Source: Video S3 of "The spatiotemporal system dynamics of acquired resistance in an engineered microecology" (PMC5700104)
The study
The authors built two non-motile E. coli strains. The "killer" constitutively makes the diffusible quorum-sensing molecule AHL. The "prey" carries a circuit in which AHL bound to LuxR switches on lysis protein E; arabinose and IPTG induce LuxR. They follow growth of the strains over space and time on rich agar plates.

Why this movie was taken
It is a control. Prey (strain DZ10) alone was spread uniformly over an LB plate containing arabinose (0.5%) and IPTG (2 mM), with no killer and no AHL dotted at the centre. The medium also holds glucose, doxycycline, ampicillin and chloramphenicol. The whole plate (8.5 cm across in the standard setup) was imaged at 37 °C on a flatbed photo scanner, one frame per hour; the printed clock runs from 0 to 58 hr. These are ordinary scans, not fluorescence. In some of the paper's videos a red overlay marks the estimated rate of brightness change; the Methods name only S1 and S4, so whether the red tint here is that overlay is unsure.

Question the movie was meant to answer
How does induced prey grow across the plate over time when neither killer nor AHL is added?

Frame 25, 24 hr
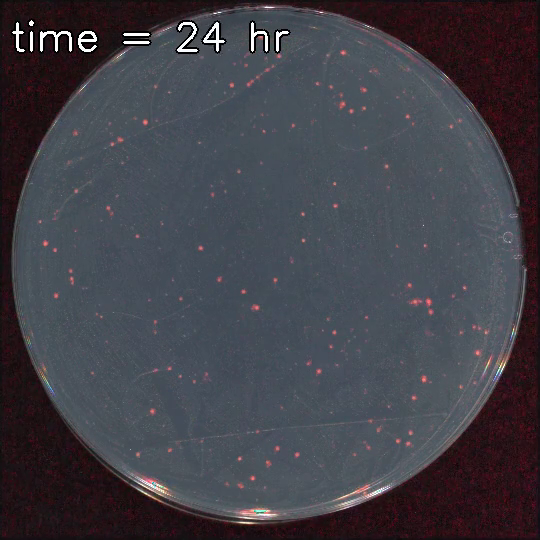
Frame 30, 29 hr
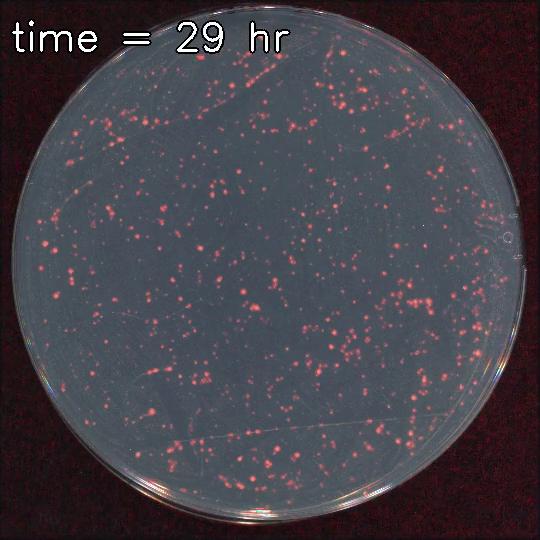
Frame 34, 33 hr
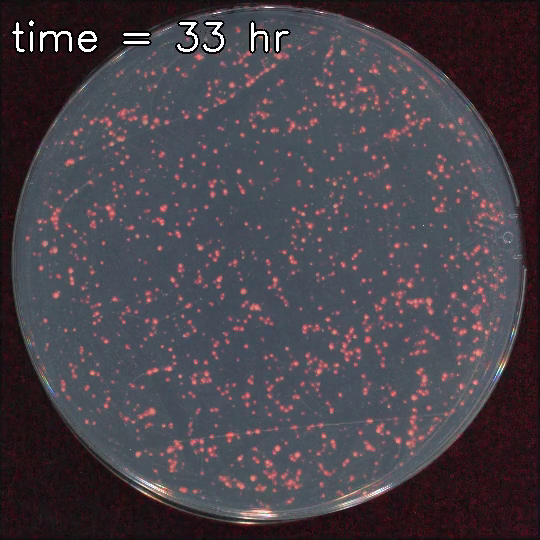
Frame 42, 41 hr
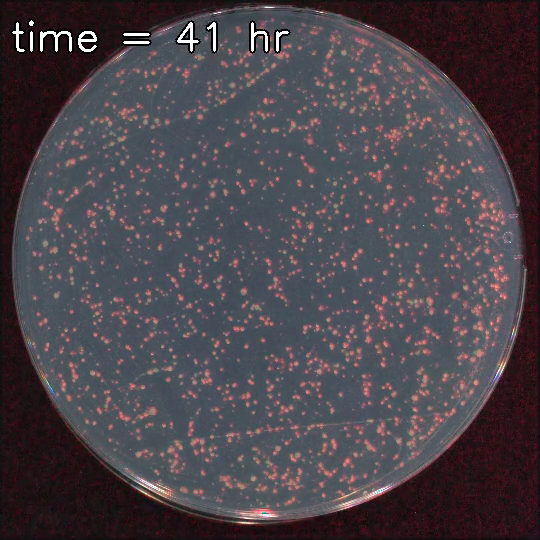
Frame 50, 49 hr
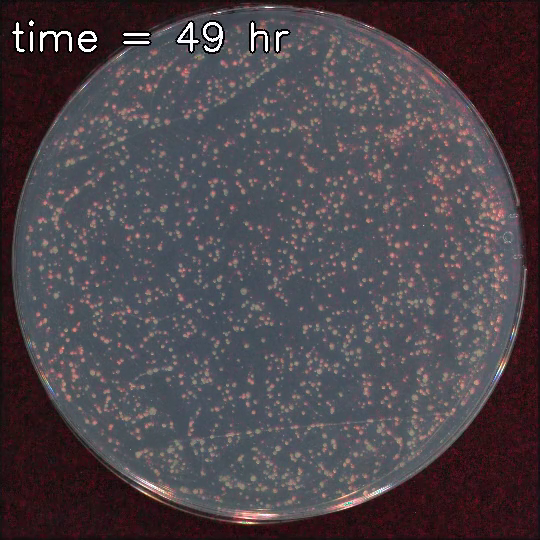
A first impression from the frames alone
Over a thousand colonies escape the arrest with neither killer nor AHL present. Frames: fixed foci appear from 18 hr, reach roughly 150–250 by 24 hr, about 700 by 29 hr and over a thousand later, and stay where they arise. The background predicts uniform growth, not a second wave. Known: loss-of-function mutants commonly arise in toxic or costly circuits. Guess: escapees lost LuxR or E, or lowered plasmid copy. A non-genetic alternative is that arabinose induction is all-or-none in some strains, so cells that never switched LuxR on could found colonies. If the same happens beside a killer, late colonies there cannot be credited to AHL selection alone.

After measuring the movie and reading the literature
Escape colonies arise without any killer signal
On the one plate filmed with no killer and no killer signal, engineered bacteria stopped growing once their circuit was switched on, and about 1,600 colonies later grew out of the stalled lawn, so late colonies far from a killer do not by themselves show selection by it; what changed in those colonies was never tested.

First, what could not be tested: no colony from this plate was ever picked, so whether these cells are mutants is unknown.

The prey should lyse only when induced LuxR meets AHL. This plate has inducers but no AHL source, so the design predicts an ordinary lawn. Instead a thin lawn appears at 10-12 hr and stalls from 16 to about 30 hr. Fixed colonies then emerge: 207 by 24 hr, 694 by 29 hr, 1,634 at the end, visible without the red overlay. The first reader's observation holds, on one plate.

Why the stall? Uninduced prey reaches a lawn gain of 17 at 24 hr, against 4 here. Induced prey with a transposon in lysis gene E reaches 13 beside a killer (S8). Strong late foci number 743 here, 567 with killer, 402 with AHL, and 0 on each of three thick-lawn plates, S5, S8 and S11. At a weak threshold S5 and S11 do show about 350 foci, so only strong colonies are absent there. I infer that induction causes some E expression without added AHL; one mutant on one plate supports this. Related PluxI-E circuits lyse cells without luxR or luxI, though glucose prevented that there.

Who are the colonies? In the AHL clearings they are 18-60 times rarer than at the same radius here (4 against 240; 10 against 185). Cells that never switched LuxR on should have grown there, so that alternative is disfavoured in its simple form. At 3-3.5 cm, colonies per unit of lawn are alike: 10.7 here, 10.8 with killer, 9.1 with AHL. Raw densities are not equal (42, 34, 23). Escape in proportion to lawn growth fits; so would more cells plated. Satellites sheltered from ampicillin and reversible recovery remain open: the ground also creeps up late, and 76 of 434 colonies picked beside killers were still sensitive.

What follows? Outside the clearing, the presence of late colonies needs no AHL selection. Inside it AHL clearly limits prey. The paper's assay compares no inducer and no AHL with inducers plus AHL (Fig. S4; Methods); lacking inducers alone, it cannot tell AHL resistance from escape from induction.

The paper prints this plate in Fig. S1B, with plateau and second rise in its heat map, but says only that no kill zone was seen. Escape from lethal circuits is well known: a new case of a known kind. The deciding test: pick colonies from killer-free induced plates, passage uninduced, replate with inducers with and without AHL, and sequence both plasmids.

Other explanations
1. Cells that never switched LuxR on at plating (all-or-none arabinose response), about 10%: should resist AHL and fill the clearing equally; seen 18-60 times fewer. Switching off later is not excluded. 2. Plasmid-free satellites after beta-lactamase clears ampicillin, about 10%. For: late, tracks lawn thickness, absent from the clearing. Against: chloramphenicol still selects the second plasmid; picked prey from killer plates were restreaked on ampicillin and 2 of 2 sequenced resistant ones kept the plasmid with an E insertion, but none came from S3; S5, a thick lawn on the same antibiotics, gives 0 strong late foci. 3. Non-genetic recovery (copy number, relief by lysis nutrients), about 12%. For: slow late creep of the ground; 76 of 434 colonies picked beside killers were AHL-sensitive and 5 of 5 sequenced sensitive ones had no E change. 4. Contaminants, about 2%: similar timing on 3 of 3 induced fresh-prey plates, none on S8. 5. Display artefact, under 1%: visible without the overlay.

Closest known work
Nearest: PMC2912849 (ePop, opened in part). Same: PluxI-E in E. coli stalls and lyses cells without luxR/luxI or AHL, also on solid medium, attributed to plasmid amplification. Differs: stall here depends on inducers; medium holds 0.2% glucose, which blocked amplification there; no escape-colony count in passages read. PMC5700104 (source, opened): same plate pictured, uncommented; IS10 in E in 2 of 2 resistant colonies from killer plates. PMC11411163 (opened in part): induced lysis toxin selects non-lysing mutants in about 24 h, in liquid. PMC8813983 (opened in part): kill-switch survivors with inactivated cassettes, inferred to arise during the assay. PMC8417073, PMC4817691 (search openings only): neighbours breaking down antibiotic. Left as new: escape colonies counted over time without AHL, their scaling with lawn thickness with and without AHL, and the missing control this exposes in one published experiment.

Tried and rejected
Red-tint artefact (rejected: green channel and untinted S1). Edge effect (rejected: density varies only 29-45/cm2 with radius). Pre-existing uninduced minority (disfavoured by the clearing). Equal raw density with and without killer (dropped: 42 vs 34 vs 23; replaced by lawn-corrected values). Colony spacing as evidence of inhibition (not used: detector merging). Plain spot counts in S5 and S11 (hundreds) went against absence there; the late-growth test gave 352 and 363 weak foci (>10), 52 and 29 (>16), 0 and 0 (>24), so strong late colonies are absent but weak local thickening is not. Two analysis scripts returned no output.

